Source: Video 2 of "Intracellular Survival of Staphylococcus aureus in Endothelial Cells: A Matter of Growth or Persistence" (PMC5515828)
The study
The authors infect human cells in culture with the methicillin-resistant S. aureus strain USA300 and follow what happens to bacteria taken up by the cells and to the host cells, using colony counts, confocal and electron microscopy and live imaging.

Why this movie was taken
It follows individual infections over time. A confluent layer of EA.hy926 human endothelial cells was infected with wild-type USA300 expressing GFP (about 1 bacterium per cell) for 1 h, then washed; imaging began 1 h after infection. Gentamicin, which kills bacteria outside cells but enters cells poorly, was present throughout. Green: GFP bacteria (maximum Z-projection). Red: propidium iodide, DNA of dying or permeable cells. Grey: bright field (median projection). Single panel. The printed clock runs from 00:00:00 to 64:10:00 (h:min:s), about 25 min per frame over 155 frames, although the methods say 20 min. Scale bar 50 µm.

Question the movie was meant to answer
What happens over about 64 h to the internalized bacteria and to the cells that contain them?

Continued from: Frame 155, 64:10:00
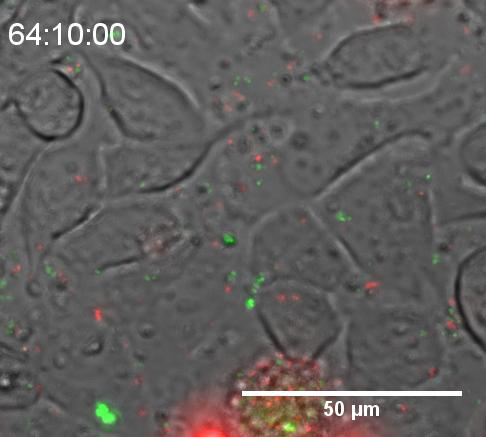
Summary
Endothelial cells can engulf *S. aureus* and shelter it from gentamicin, so an infection's course depends on whether the host holds bacterial growth in check. Here the followed GFP focus, probably internalized, lost more than two-thirds of its signal in the first 4 h. It regained its starting level by about 16:40 and held near it until about 22:00, while its propidium-negative host crawled and changed shape. From about 23:45 it outgrew all earlier values, and growth was strong to 33:20. The mass reached about 11 by 16 µm, then expanded more slowly as the host rounded up. At 43:45 the bacteria nearly filled a body of 20 by 22 µm with no propidium signal inside. By 44:10 the host had ruptured, scattering GFP clusters, and a propidium-stained remnant followed at 44:35. The clusters then thinned, through wash-away, gentamicin killing or both. Neighbouring cells stayed joined and propidium-negative to 64:10. Other infected cells differed. One mass grew until 18:45, held, then dwindled from about 25:50. Another host was packed within hours by 21:15, turned propidium-positive and probably stayed as a granular body that kept its bacteria.

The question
The movie answers partly. For one infection the sequence is clear: early loss and slow recovery (00:00:00 to about 16:40), a steady small load (to about 22:00), replication (from about 23:45 to 43:45), host rupture and bacterial release (44:10), and a propidium-stained remnant (44:35 onward). So apparently internalized bacteria can stay few for a day, then multiply and probably kill their host. Decline of a large load, and death without dispersal, show that this is not the only course, but the frequency of each fate is unknown. The movie does not show the bacterial compartment, the killing mechanism or the viability of released bacteria. No new outgrowth appears in the 20 h after rupture, so reinfection is unproven.

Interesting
1. Strong growth began after a day at low load, while another mass shrank in the same sheet and a third host was overrun within hours. Dormancy, balanced killing and division, or delayed vacuole escape could explain the delay. The delay is clear; its cause is not, and the early dip and recovery of GFP could be killing and slow regrowth or acid quenching. A growth-dilution reporter with vacuole and cytosolic-escape markers would separate these.

2. The packed host excluded propidium iodide, apparently until rupture, and expansion slowed beforehand, whereas another packed host became permeable without bursting. Membrane failure may depend on a late toxin switch or on mechanical overload. I am confident that dispersal took under 25 min, and fairly confident that the membrane held, because propidium was visible in the other packed host despite its bright GFP; a leak within the last interval would be missed. Imaging every minute with an *agr* reporter, toxin mutants and a far-red death dye would test this.

3. Apparently healthy cells carried propidium-stained bodies as they moved (around 19:35, and the ruptured host's remnant late on), and one cell with a faintly stained body apparently contracted, blebbed and respread (21:40 to 22:30). Efferocytosis could clear debris or take up bacteria with it. Joint movement is fairly convincing; engulfment is not. Three-dimensional membrane imaging and phosphatidylserine blockade would test it.

